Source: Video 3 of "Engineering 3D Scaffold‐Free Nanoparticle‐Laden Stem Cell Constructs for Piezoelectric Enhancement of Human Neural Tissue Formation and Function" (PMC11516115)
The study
The authors culture human neural stem cells (line SCC008) on a surface coated with piezoelectric barium titanate nanoparticles (about 200 nm each, also present as small aggregates), where the cells form loosely attached 3D spheroids. They aim to use ultrasound to activate the particles as wireless electrical stimulators, and test what this does to neural tissue.

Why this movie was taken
It is part of the description of how spheroids and particles behave together in culture, filmed live by confocal microscopy. Green: nanoparticles coated with FITC-labelled poly-L-lysine. Red: cell membranes, including intracellular membranes, liposomes and lipoproteins, stained with Vybrant CM-DiI. The grey background appears to be transmitted light; yellow is where green and red overlap in the image. Single panel with one spheroid. A related figure shows a spheroid about 50 µm across after 4 days of incubation; whether it is this one is not stated. No clock or scale bar is visible in the frames supplied, and frame interval and scale are not stated. No ultrasound is mentioned for this recording.

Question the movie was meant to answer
How, if at all, do the cells of a spheroid interact with the nanoparticles around them, and where are the particles over time?

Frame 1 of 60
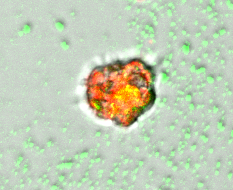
Human neural stem cells hold together here as a compact spheroid, probably through cadherin contacts, while clinging only loosely to a floor coated with barium titanate particles. Neural stem cells in culture normally extend and retract actin-driven protrusions, grip the substrate through adhesions and take up material by endocytosis. The polycationic poly-L-lysine on the particles should bind the negatively charged cell surface, so surface cells could catch, drag or engulf them. The movie probes whether they do so, and where the particles end up.

The spheroid is already associated with particles. CM-DiI marks membranes throughout it, and the bulging outline shows individual cells at its edge. FITC-poly-L-lysine overlaps the membrane dye in a broad central patch and in smaller spots near the margin, suggesting earlier collection. A single projected view cannot separate particles inside cells from those stuck between, on or beneath them, and shed FITC-poly-L-lysine could contribute. A rounded, dye-poor area near one edge may be a nucleus or vacuole.

Outside, particles and aggregates lie densely on some sides but sparsely along one flank. The spheroid may have cleared that ground, or the coating may have been uneven; one frame cannot show movement or uptake.

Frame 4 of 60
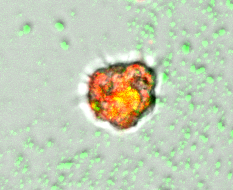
The spheroid is alive and mechanically active: its surface cells extend and withdraw fine protrusions while the whole cluster shifts slightly, toward its lower, pointed lobe. Thin radial spikes around the margin change position and length from frame to frame, which fits filopodia built from bundled actin that polymerises at the tip and is drawn back by retrograde flow. Some could instead be retraction fibres, but their quick turnover favours filopodia. They probe both the sparse flank and the particle-rich side, yet no contact can be seen to pull a particle in.

The outlying particles hold their positions, so the displacement belongs to the spheroid, consistent with weak, changing adhesion. The central FITC-poly-L-lysine patch remains within the cluster, but the spot near the margin barely shifts as the nearby outline moves. That spot might lie on the floor beneath the cells, or the cells might be rearranging around it. No clear new uptake is visible.

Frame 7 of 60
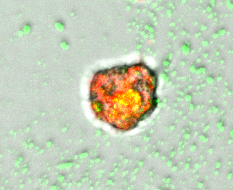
The spheroid is creeping toward its particle-rich side while its cells withdraw most of the fine protrusions on the sparse flank. The spikes there shorten and drop out one after another, leaving a smoother margin that has moved slightly inward, while a protrusion at the upper corner persists. Filopodia that fail to grip probably lose their actin bundles to retrograde flow, and cortical actomyosin tension then rounds up the edge; small shifts in focus could also hide some spikes.

On the opposite side, the advancing edge now meets a particle cluster, and FITC-poly-L-lysine signal overlaps its dark rim more clearly. The cells may be binding those particles or simply overlying them; no particle is seen to travel inward, and most neighbours stay put.

The marginal FITC spot now moves with the spheroid, making my earlier suggestion that it lay on the floor less likely. It and the central patch are probably carried by the cells, whether inside or stuck to them.

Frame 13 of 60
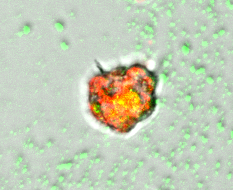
The spheroid pulls in a particle from the floor beside its lower lobe, the first clear interaction. The particle holds its place beyond the bright rim, then leaves it and travels about 7 µm up to the margin, while the local edge advances only a few micrometres and neighbouring particles stay put. It therefore moved rather than being overrun. A surface cell probably caught the poly-L-lysine coat with a protrusion too thin to resolve and drew it back; in fibroblasts, poly-D-lysine beads bound at the cell edge ride inward on actin flow (PMC5299216).

On the sparse flank, a surface cell builds a conspicuous spike at the shoulder. It lengthens, fades briefly, then reappears thicker and leaning outward, as expected of an actin-driven filopodium or small bundle; the fading may mean it tilted out of focus. It catches nothing visible.

The cluster's creep toward the particle-rich side stops, then eases back slightly. The FITC-poly-L-lysine signal over that rim weakens as its particles stay outside, favouring overlap over capture there. The central patch and marginal spot stay with the cells.

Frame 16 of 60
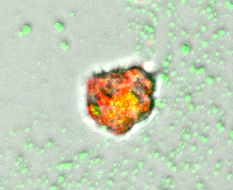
The spheroid's surface cell has taken back its long protrusion on the sparse flank. The spike swings upright and thins, then only short stubs remain along a flatter shoulder. This fits a filopodium that found no firm grip and was pulled in as actin assembly fell behind retrograde flow, although part of it may have tilted out of focus.

The whole cluster meanwhile drifts a little further from the particle-rich side, toward the sparse flank and its lower lobe. The central FITC-poly-L-lysine patch and marginal spot travel with it, again suggesting cell-associated material. A bright rounded body at the upper corner also follows, so it is probably a bleb or debris tethered to the cells.

At that trailing corner, a dark strand toward the particles becomes clearer, perhaps a retraction fibre, but the neighbouring particles are not dragged along. Beside the lower lobe, the particle drawn from the floor now sits on the margin and shifts with it toward the sparse flank. It is held at the cell surface; engulfment is not shown.

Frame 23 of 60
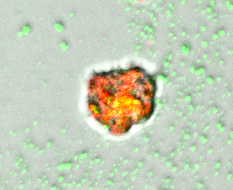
The spheroid's cells are rearranging against one another while the cluster as a whole barely travels, edging slightly back toward its particle-rich side. The cell or cells of the lower lobe round up and the cleft beside them deepens, as expected if cortical actomyosin tension locally outweighs cell-cell adhesion. Brief spikes keep appearing and vanishing on the flanks, so probing continues. At the upper corner, the bright body loses its separate outline and faint CM-DiI-positive material lies farther along the edge, possibly a resorbed bleb or shifting membrane debris.

The central FITC-poly-L-lysine patch changes shape with the cells: its upper part recedes, while small foci become clearer beside it. Cell-borne particles are probably being redistributed, though cells tilting through focus could do the same; this is not evidence of new uptake. The captured particle beside the lower lobe moves slightly toward the sparse flank and then back, as the cluster does, while distant particles stay fixed. It is attached to the cells, but it remains at the margin and engulfment is not shown.

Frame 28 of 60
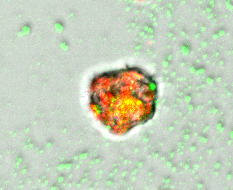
The spheroid has now captured a second, larger target: an aggregate about 5 µm wide lying outside the upper corner on the particle-rich side. It creeps at first, then jumps about 5 µm between successive frames, and settles within the cell outline after about 10 µm in all. Its path is much longer than the slight advance of that edge, and nearby particles stay fixed, so the cells pulled it rather than simply sliding over it.

The dark strand from the corner runs along the aggregate's outer side toward particles that do not move, and fades as the aggregate comes in. It could be a tether or a retraction fibre. A second dark line appears inside the outline and points at the arriving aggregate, perhaps an actin bundle or a membrane fold under tension. Probably a protrusion bound the poly-L-lysine coat and actin flow, with or without myosin tension, broke the aggregate's hold on the floor.

The aggregate remains compact at the edge; whether it is on a cell or engulfed is unresolved. Farther down this flank, the margin merely advances onto a stationary particle. The cleft beside the lower lobe flattens, so the earlier rounding was reversible.

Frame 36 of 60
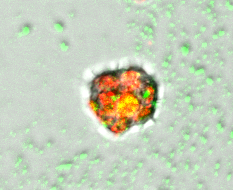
The spheroid's cells are carrying the captured aggregate deeper. It moves steadily inward from the rim while that edge stays in place or advances slightly, so it is travelling relative to the cells, more slowly than during its capture. CM-DiI-positive membrane now appears on its outer side as well, as expected if a surface cell is wrapping it by actin-driven, phagocytosis-like engulfment or neighbouring cells are closing around it. Overlap in depth could look the same, so a sealed internal compartment is not shown. Its slight elongation may reflect turning or squeezing.

The cells also stand out as separate lobes, and the central FITC-poly-L-lysine patch becomes a rounded, sharply bounded body. This is probably one particle-loaded cell rounding up under cortical tension, though a focus shift may contribute.

Fine spikes, probably filopodia, return along the upper margin and particle-rich side, with a stouter one at that side's lower corner. The particle at the rim below the captured aggregate stays put, so contact alone does not ensure inward transport.

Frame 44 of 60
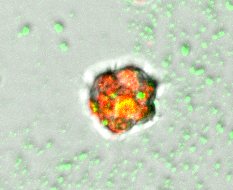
The spheroid's cells keep moving the captured aggregate inward, slowly and fairly steadily, toward the particle-loaded central region. It travels farther than the nearby rim recedes, while the opposite margin stays put, so drift of the whole cluster cannot explain it. It also becomes more compact, probably by turning. Actin flow on a cell surface, motor-driven transport after engulfment or cell rearrangement could each carry it; its location inside a cell remains unproven.

On the same flank, the margin folds in between two cells, leaving the rim particle in the notch. That particle barely moves as the cells draw back, so it is probably held more firmly by the floor than by them. The corner above sharpens into a short point, and a thin filopodium-like spike rises between the upper lobes, then shortens.

Beside the lower lobe, the first captured particle now crosses from the margin to just inside it, moving about 2 µm inward, and CM-DiI-positive membrane begins to show on its outer side. It had ridden the edge for many frames, so its entry lags its capture. Wrapping by a surface cell would look like this, but so would overlap in depth. The central body loses its crisp outline, so its rounding was transient or focus-dependent.

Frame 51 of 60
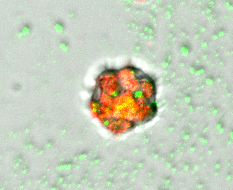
The spheroid's cells relax the fold on the particle-rich flank and push that edge outward again, yet the captured aggregate keeps creeping inward. The opposite motions strengthen the case for transport relative to the cells, now slower than during capture. The aggregate sits where several CM-DiI-positive lobes meet, so it could lie in a cleft between cells as readily as inside one.

The notch fills and the pointed corner above it rounds off, probably as cortical tension eases and the cells spread along one another. The rim particle stays put as the margin advances back over it, again showing that contact need not lead to capture. Fine filopodium-like spikes extend beside it, and a CM-DiI-positive one rises from the top lobe.

The particle-loaded central region broadens sideways, probably as its cells spread or shift in focus. The first captured particle, beside the lower lobe, stays with the cells slightly deeper within the edge, and more CM-DiI-positive membrane lies on its outer side. That is consistent with progressive wrapping, though not proof of it.

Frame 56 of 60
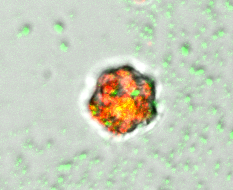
The spheroid's surface cells withdraw their protrusions and smooth the upper margin. The spike on the top lobe first lengthens, then shortens and disappears, while spikes on the sparse flank and beside the rim particle also fade. This again fits filopodia that found no lasting grip and were drawn in by retrograde flow, though some may have left focus. None brings in a particle.

The captured aggregate moves about 2 µm farther inward while the cluster shifts about 1 µm in a different direction, toward the lower lobe. Shared drift therefore cannot explain the step, and the aggregate is still travelling relative to the cells at about its recent pace. Its slight elongation may be turning or squeezing between the lobes. The rim particle on that flank keeps its place at the edge, supporting firmer attachment to the floor than to the cells.

The lower lobe's cells press closer to the central region, blurring the cleft. The FITC focus there, the first captured particle, stretches and dims, perhaps by moving in depth or coming apart; internalisation is not shown.

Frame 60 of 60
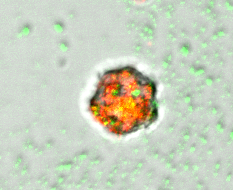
The spheroid's cells now hold the captured aggregate nearly in place: it shifts only slightly outward, along with the whole cluster and the adjoining rim, and becomes rounder, probably by turning. Its inward transport has at least paused, perhaps because it is lodged between lobes or held in one cell.

Beside the lower lobe, the first captured particle resolves into two FITC-positive foci that move apart, to about 5 µm, as a dye-poor gap widens around them. The cells may be pulling a small aggregate apart or separating two neighbouring particles as they shift, though a change in depth could also reveal the second. The foci stay inside the margin, so this is redistribution of existing cargo, not new uptake.

A spike on the top lobe briefly returns and withdraws, and another appears on the upper sparse-side shoulder, so filopodium-like probing continues. The rim particle again keeps its place at the edge.

Overall, the movie shows two floor particles actively captured, one at the lower lobe and one at the upper corner, the larger then carried well inward. Most floor particles stay put, and internalisation remains unproven.

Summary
Human neural stem cells form a cohesive, weakly anchored spheroid, about 50 µm across, whose surface cells probe a floor of poly-L-lysine-coated particles, probably with actin-based filopodia. The frame interval is unknown, so times are frame numbers; the scale comes from Video 2, which shows the same field. At frame 1 the cells already carry FITC-positive material in a central region and near one margin. Between frames 8 and 14, cells draw a floor particle about 7 µm to the margin beside the lower lobe. It rides that edge until about frame 36, then moves just inside. Between frames 23 and 28, cells pull a larger aggregate about 10 µm inward across the opposite, particle-rich margin, half of that in one step. They carry it a similar distance by frame 44, more slowly, keep moving it to about frame 56, and hold it nearly still by frame 60. The cells meanwhile round up, fold and spread, probably by shifting cortical tension against cell-cell adhesion. Most floor particles stay put, including one at the rim that the margin repeatedly covers and exposes.

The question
The movie answers this largely. The spheroid's cells interact actively with particles: two leave the floor and join the spheroid, at frames 8–14 and 23–28. Both move much farther than the nearby margin advances, and the second keeps moving inward to about frame 56 relative to the cells. In the wider view, these are the only clear losses among roughly two thousand floor particles, so detachment by itself is rare. The central FITC region and marginal spot stay with the cluster from frame 1, so cells probably held particles before filming began. Contact alone does not ensure capture. Membrane dye comes to lie on the outer side of both captured particles, as wrapping would give. Neural stem cells take up poly-L-lysine-coated iron oxide nanoparticles by an actin-dependent route (PMC4979740), but these captured particles are micrometre-sized. The view cannot separate particles inside cells from those between, on or beneath them, so internalisation is unproven.

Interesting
1. Capture at a distance. Both captured particles start to move while still several micrometres beyond the visible margin, which suggests that fine protrusions reach and reel them in. A dark strand lies beside the second and fades as it arrives, but it also points to particles that stay, so I am only moderately sure. Faster imaging with a live actin reporter, with and without Arp2/3, formin or myosin II inhibitors, would test this.

2. Selective capture. Two particles come in, while the rim particle resists repeated contact. Floor attachment, particle size or local cell adhesion might decide which are taken. The difference is clear, but its cause is a guess from three particles. Tracking many particles while varying poly-L-lysine density and floor bonding, with pull-off force measured by optical or atomic force methods, could separate these.

3. Different fates after capture. The aggregate goes steadily inward, whereas the first particle waits at the edge for many frames before slipping inside and resolving into two foci by frame 60. Cells may be sorting or splitting cargo, or simply rearranging around it. My confidence is low because depth shifts could mimic splitting. Time-lapse z-stacks with lysosome markers and quenching of extracellular FITC would help.

